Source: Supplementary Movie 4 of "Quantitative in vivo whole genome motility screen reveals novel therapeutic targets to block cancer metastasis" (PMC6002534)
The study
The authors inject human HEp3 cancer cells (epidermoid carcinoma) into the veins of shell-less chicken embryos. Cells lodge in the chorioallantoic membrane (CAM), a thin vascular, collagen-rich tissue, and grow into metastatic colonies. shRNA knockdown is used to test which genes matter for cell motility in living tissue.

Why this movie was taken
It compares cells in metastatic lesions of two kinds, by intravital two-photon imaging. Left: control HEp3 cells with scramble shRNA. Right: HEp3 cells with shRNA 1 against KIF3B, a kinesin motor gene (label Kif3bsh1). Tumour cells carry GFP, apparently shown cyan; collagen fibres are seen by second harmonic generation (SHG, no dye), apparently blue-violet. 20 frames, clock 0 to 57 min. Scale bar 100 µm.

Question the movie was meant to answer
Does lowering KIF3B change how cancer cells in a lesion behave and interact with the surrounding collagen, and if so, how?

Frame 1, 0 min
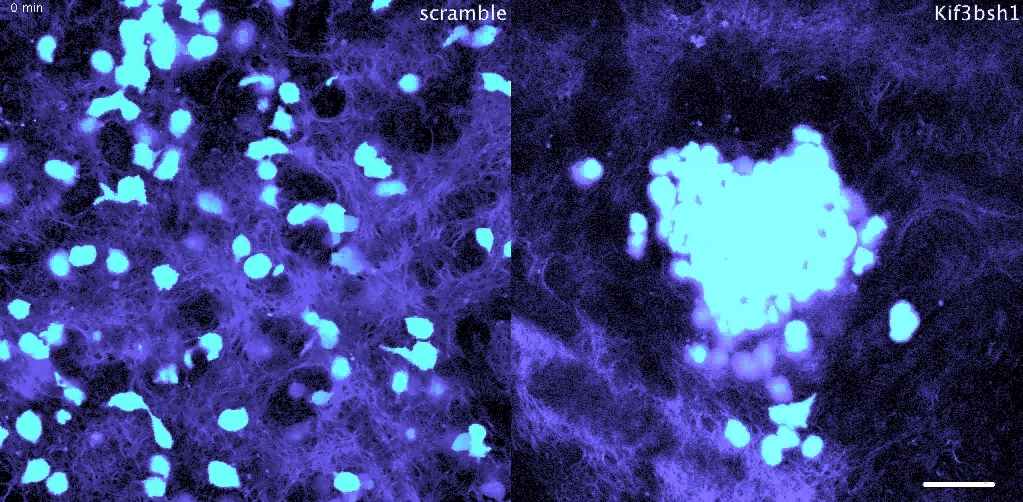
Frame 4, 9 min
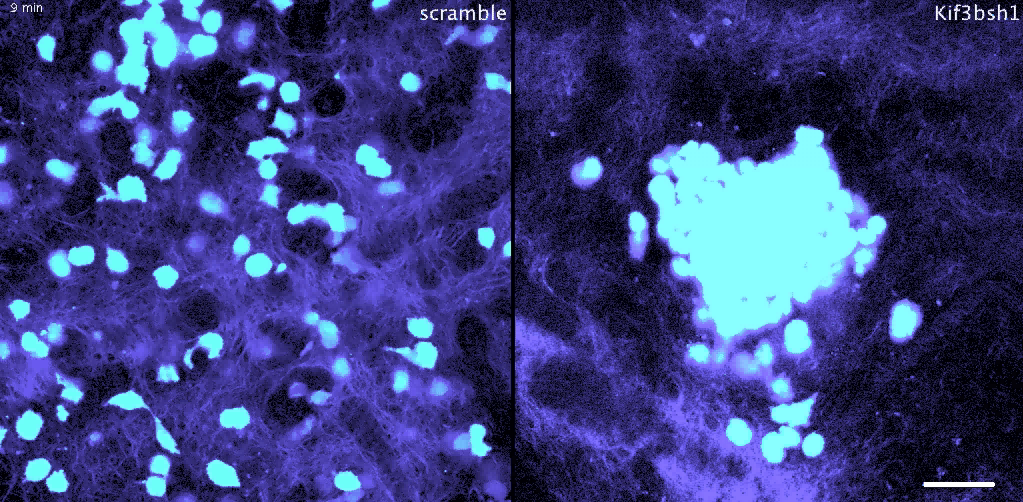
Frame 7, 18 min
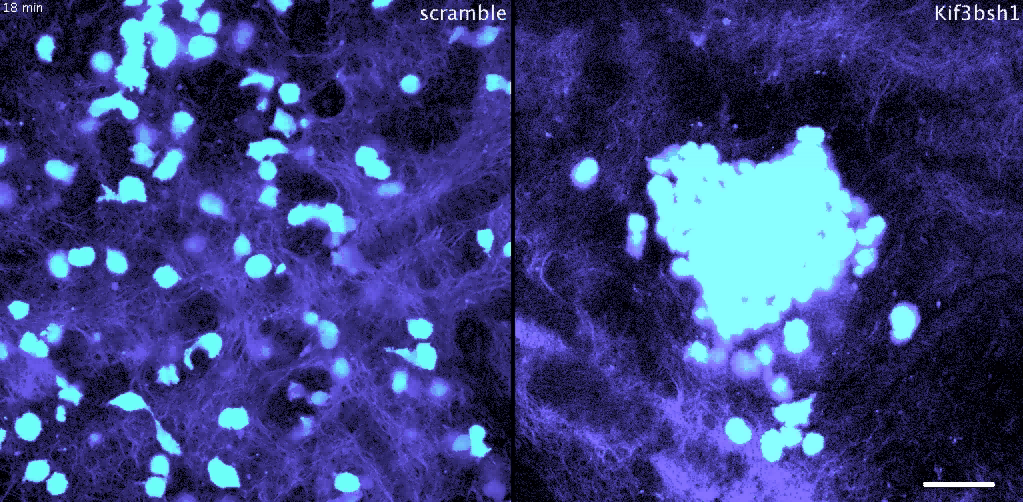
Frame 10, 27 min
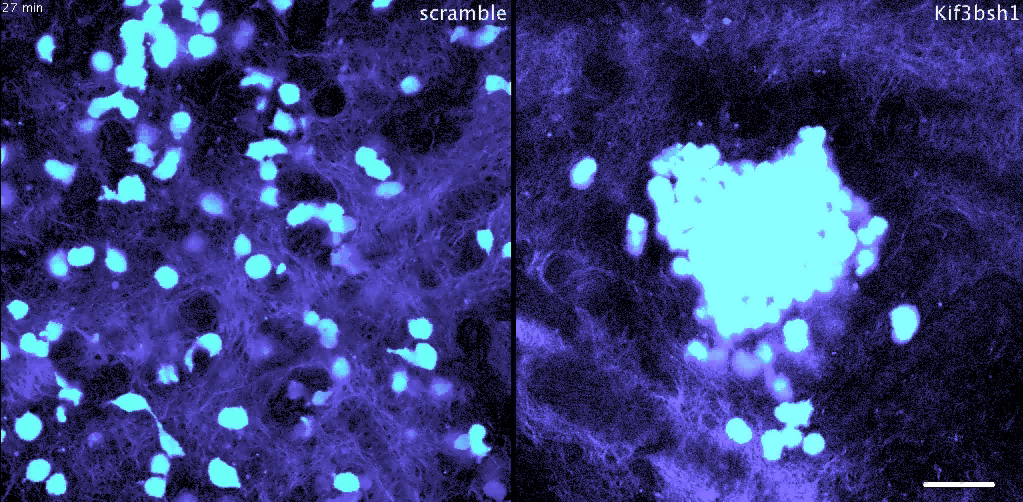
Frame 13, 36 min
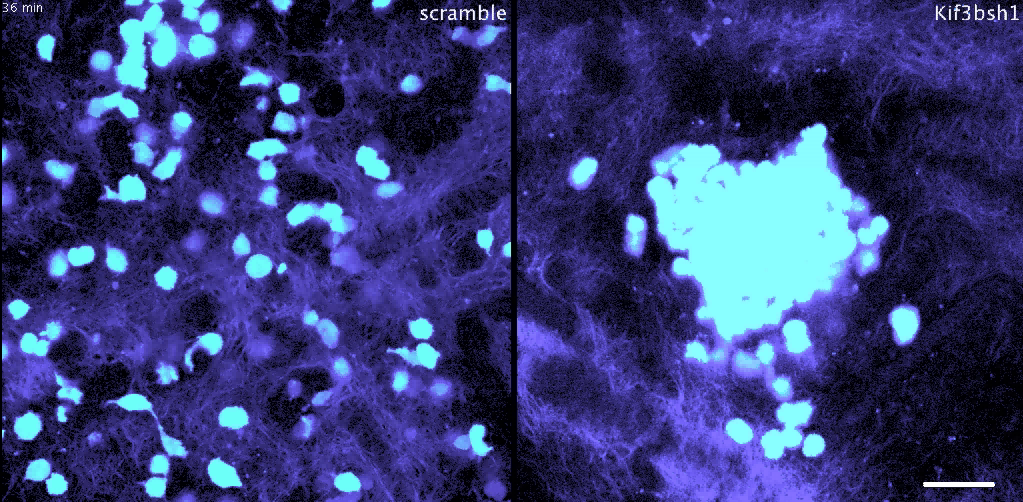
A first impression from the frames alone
Two control cells travel in relay while tethered: the leader moves first, and the follower catches up as the leader slows. Seen: the lower cell makes most of its roughly 30 µm of body travel in the first half of the movie, gaining only about 2 µm over 45–54 min. The upper cell does most of its roughly 18 µm after about 27 min, in the same direction. The thread between them never breaks. Inference: this staggered order resembles tandem, inchworm-like movement, where tension in the link or a shared collagen track lets one cell's advance bring the other along. Random independent migration would not readily give the same heading, a lasting link and this order. With one pair, coincidence is possible.

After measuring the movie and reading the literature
Two linked cancer cells move one after another
In one pair of control cancer cells joined by a thin thread, one cell moves away first and its neighbour starts 15-20 minutes later, then keeps pace without closing the gap; whether the thread plays any part is untested.

This rests on one pair of control HEp3 cells. The deciding tests, cutting the thread and scoring many pairs in raw stacks, cannot be done on this file. In a second movie, 0 of 6 linked pairs showed a clear relay, though some of those tracks are poor.

The staggered order is real in this pair. Most cells here barely move: among 34 control cells tracked for the whole hour the median net travel is 3.0 µm, and the linked cells travelled farthest, 28.9 and 17.0 µm. Tissue drift was below one pixel. The lower cell covers 18.7 µm by 27 min and only 2.6 µm over 45-54 min; the upper covers 5.9 µm by 27 min and most of its path afterwards.

Three parts of the description need correction. The follower does not catch up: the distance between bodies grows from 67 to about 82 µm by 24 min, then stays there. The headings differ by about 33 degrees. The upper cell also shortens, its rear retracting 23 µm while its front advances 13 µm. 'Never breaks' rests on the eye, since the thread is near background in frames 4-9.

Does the thread carry force? The spacing stops growing about when the follower gets going, as a link at its limit would give. But the follower heads 30-40 degrees off the line to its partner, the thread shows no reliable straightening, and speed correlations give no clear delay. A simpler account is that the leader draws out a trailing process, much as the upper cell leaves a tail on its free side with no cell seen at the end, and the upper cell then moves off on its own. Collagen guidance is unshown: nearby fibres are weakly oriented and do not match the thread. Among 55 unlinked pairs of moving cells, 3 were as aligned and as staggered, so chance remains open, and this pair was chosen because it stood out.

The figures and passages of the paper that I examined report protrusions and speed, not linked movement. Supplementary Fig. 4a shows a similar thread without comment. Linked leaders and followers with lengthening filopodia are already described for neural crest, and tumour cells streaming along collagen in mammary tumours. What is left is one more example, in a carcinoma lesion, with its cause unknown.

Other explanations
1. Tension through the thread pulls or releases the follower: about 15%. For: separation stops growing at about 24 min, near the follower's onset, then stays constant. Against: heading off-axis; thread bow noisy, 1.8 to about 1.0 µm with a late value of 1.7, so no reliable straightening; the upper cell's own front advances; 0 of 6 other pairs.
2. Chance pairing of two independent movers: about 20%. For: 9 of 55 unlinked pairs of movers share a heading within 33 degrees, and 3 of 55 are also as staggered. Against: the linked cells are the two farthest movers, although the pair was picked because it stood out.
3. Post-division bridge or nanotube: possible as the thread's identity and compatible with the others; no nucleus, division or membrane is visible.
4. Drift or focus artefact as the cause of the motion: under 5%.

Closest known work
Nearest: PMC3367809 (opened, passages), a model of chick neural crest chains whose table lists reports of linked cells up to about 100 µm apart, filopodia lengthening or shortening as one cell moves away or toward another, and cells moving toward contacts. Same: linked leader and follower, lengthening link. Differs: neural crest, chains, model. Left as new: one such pair of carcinoma cells in a CAM lesion.
PMC8234170 (opened, passages): mammary tumour cells streaming on thin collagen fibres, with macrophages. Same: tumour cells in line. Differs: no tethered delay in passages read.
PMC9030013 (opened, passages): nanotubes between mesothelioma cells on fibres, formed as cells move past each other. Same: thread drawn by separation. Differs: in vitro, no relay in passages read.
PMC10760762 (abstract opening only): leader cells on aligned collagen. Differs: clusters.
PMC6551637 (abstract opening only): intravital motility screen; no relay in the text shown.

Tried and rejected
Drift as cause: rejected. Threshold choice: same order at three thresholds and a brightness-scaled one. Thread straightening: inconclusive. Collagen fibre along the thread: not found, GFP masks the spot. Speed cross-correlation: no clear delay, too few points. KIF3B panel: only 5 full tracks and no linked pair sought, so not testable. Second movie: pairs tracked, 0 of 6 clear relays, some tracks jump. A first tracking script failed before giving tracks.

